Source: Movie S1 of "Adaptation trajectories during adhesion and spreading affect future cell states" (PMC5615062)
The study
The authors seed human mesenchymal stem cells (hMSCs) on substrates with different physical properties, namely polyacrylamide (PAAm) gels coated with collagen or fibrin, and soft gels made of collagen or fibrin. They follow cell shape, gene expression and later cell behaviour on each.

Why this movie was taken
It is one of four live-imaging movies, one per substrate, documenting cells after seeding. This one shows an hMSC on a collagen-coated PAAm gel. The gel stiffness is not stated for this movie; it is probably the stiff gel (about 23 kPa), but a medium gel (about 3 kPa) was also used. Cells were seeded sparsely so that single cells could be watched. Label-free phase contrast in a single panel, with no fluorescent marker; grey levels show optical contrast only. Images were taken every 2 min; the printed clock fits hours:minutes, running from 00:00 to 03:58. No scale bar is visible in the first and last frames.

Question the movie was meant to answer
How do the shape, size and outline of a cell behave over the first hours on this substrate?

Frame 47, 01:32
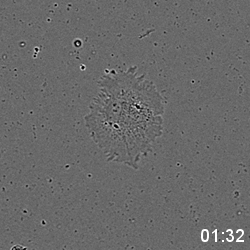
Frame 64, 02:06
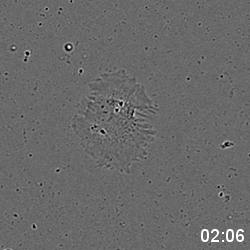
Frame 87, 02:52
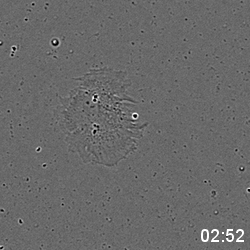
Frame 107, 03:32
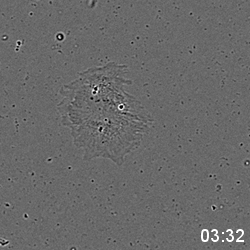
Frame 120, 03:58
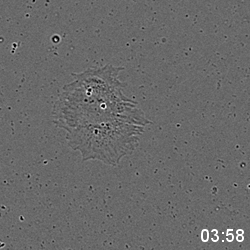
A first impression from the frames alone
Captured sphere pauses at the edge, then travels inward at a steady slow pace without slowing at the lamella-to-organelle boundary. Seen, relative to the fixed ring-shaped particle on the substrate: the sphere drifts in fast, almost stops from about 02:40 to 02:56, then moves inward at a nearly constant pace until 03:58, covering over a third of the cell's width. The pause fits a binding or adhesion step before coupling to the cell. Known from other cells: beads bound to integrins can be carried rearward by actin flow, and that flow usually slows near the cell body. A constant pace across both zones is therefore not what simple retrograde flow predicts; uptake followed by internal transport, or cortical flow over the whole dorsal surface, could explain it (inference). One confound is that loose debris drifts in the same direction, so slow rolling under medium flow is possible, although the roughly tenfold slower speed requires strong coupling to the cell.

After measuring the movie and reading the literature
Drifting particle sticks, then moves slowly inward
One drifting round particle stopped at the edge of a spread human stem cell for about 12 minutes and then moved towards the cell centre over the next hour, about ten times slower than free particles and in surges, not at a steady pace; what moved it was not tested.

Nothing here tests the cause: the movie has no actin label, no inhibitor and no reversed flow. What follows separates what is seen from what is inferred, for one sphere on one cell.

Round debris drifts from right to left past a spread mesenchymal stem cell. At 02:38 one sphere, arriving at 3-7 px/min, stops at the spiky, hollow right flank. It stays within about 1 px for roughly 12 minutes, then travels inward for over an hour and ends near the cell centre. Frames were registered on background specks, and three fixed specks hold to about 0.3 px. The path is almost straight: 33.0 px net for 34.5 px travelled from f88 to f120.

The stop and inward travel are real. The steady pace is not. Speed goes from 0.39 px/min to a surge of 0.71 at 03:14-03:26, falls to 0.43, then rises to 0.60. A surge model fits better than a pause plus one speed, with segments chosen after viewing. The sphere slows locally just inside the granular zone, but inner speeds are not below lamella speeds. The other bright cluster moves left during the surge, though step-by-step agreement is weak.

The behaviour is not general even here. Of two spheres followed onto the cell, one stopped at the edge and moved slowly inward. The other crossed the same flank at 2-5 px/min without stopping, lodged in the upper cluster, and later shifted inward slowly with a reversal. Two others passed the cell and left.

The most likely account is ordinary: a sticky particle engages the upper cortex and rides inward. With a scale inferred from Fig. 1c, its speed is about 0.3-0.55 um/min, close to 0.17-0.44 um/min for fibronectin beads on fibroblasts. The unchanged halo fits a particle outside the cell. Against this, no inward flow was detected in the nearby texture, and beads in that study slowed inward. Sticky rolling remains a serious rival because drift and inward directions coincide on this flank. Uptake is possible, without positive evidence.

No measured repeat was found in four other movies: S2 has one possible case by eye, S3 and S4 none clear, S5 was not testable. The source text passages, Figs 1 and 3 and supplement text do not report it; the other figures were not opened. It is one more case of a known kind, of low interest.

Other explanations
(a) Sticky rolling or sliding over the cell under medium drift, about 27%. For: all tracked free spheres drift left along similar lines; the first sphere crossed this flank at drift speed and then lodged; off-cell spheres also pause for 2-4 min, and one leaving the upper-left edge had slow stretches. Against: a 12-min stop, then over an hour of directed slow motion with no return to drift speed.
(b) Uptake and transport inside the cell, about 14%. For: it passes through nearly static granules and ends near the centre. Against: no change in halo or core, which is weak evidence because the display is filtered.
(c) Edge retraction or cell translation alone, about 3%: nearby texture is too slow, though part of the surge is shared with the other cluster (up to 0.53 px/min).
(d) Registration drift, below 1%: three fixed specks stay within about 0.3 px.

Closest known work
Nearest: PMC3556026 (passages opened). Fibronectin beads of 4.5 um on fibroblasts couple to retrograde flow and move towards the nucleus at 0.44 um/min (chick) or 0.17 (MEF), fastest at protrusions and slowing inward; PLL-only beads that stuck did not move. Same: edge attachment, inward carriage, speed range. Left as new: only that this is an unplanned particle of unknown coating on one hMSC, with a 12-min stop and no inward slowing.
PMC5299216 (opened): poly-D-lysine beads on 3T3 lamellipodia move at 46.6 nm/s, the same as actin; its introduction cites a bead that diffuses first and is carried once engaged. Same kind of event, faster.
PMC2535565 (passages opened): lamellum flow 0.05-2.5 um/min, which includes our inferred speed; flow is uniform in cells without focal adhesions, so a steady pace alone would not exclude flow.

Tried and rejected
Constant speed after the pause: not supported by segment slopes or BIC. Registration drift: rejected. Single-reference registration failed in some early frames, so cumulative steps were used; the two agree within 0.25 px from f61. Signs of uptake in halo contrast: none. Carriage by moving texture: too slow, but static ventral features may dominate and no known flow served as a positive control, so absence of flow is not shown. Sphere-versus-cell step correlation: weak, 0.37-0.39. S2 as a measured repeat: registration too poor.

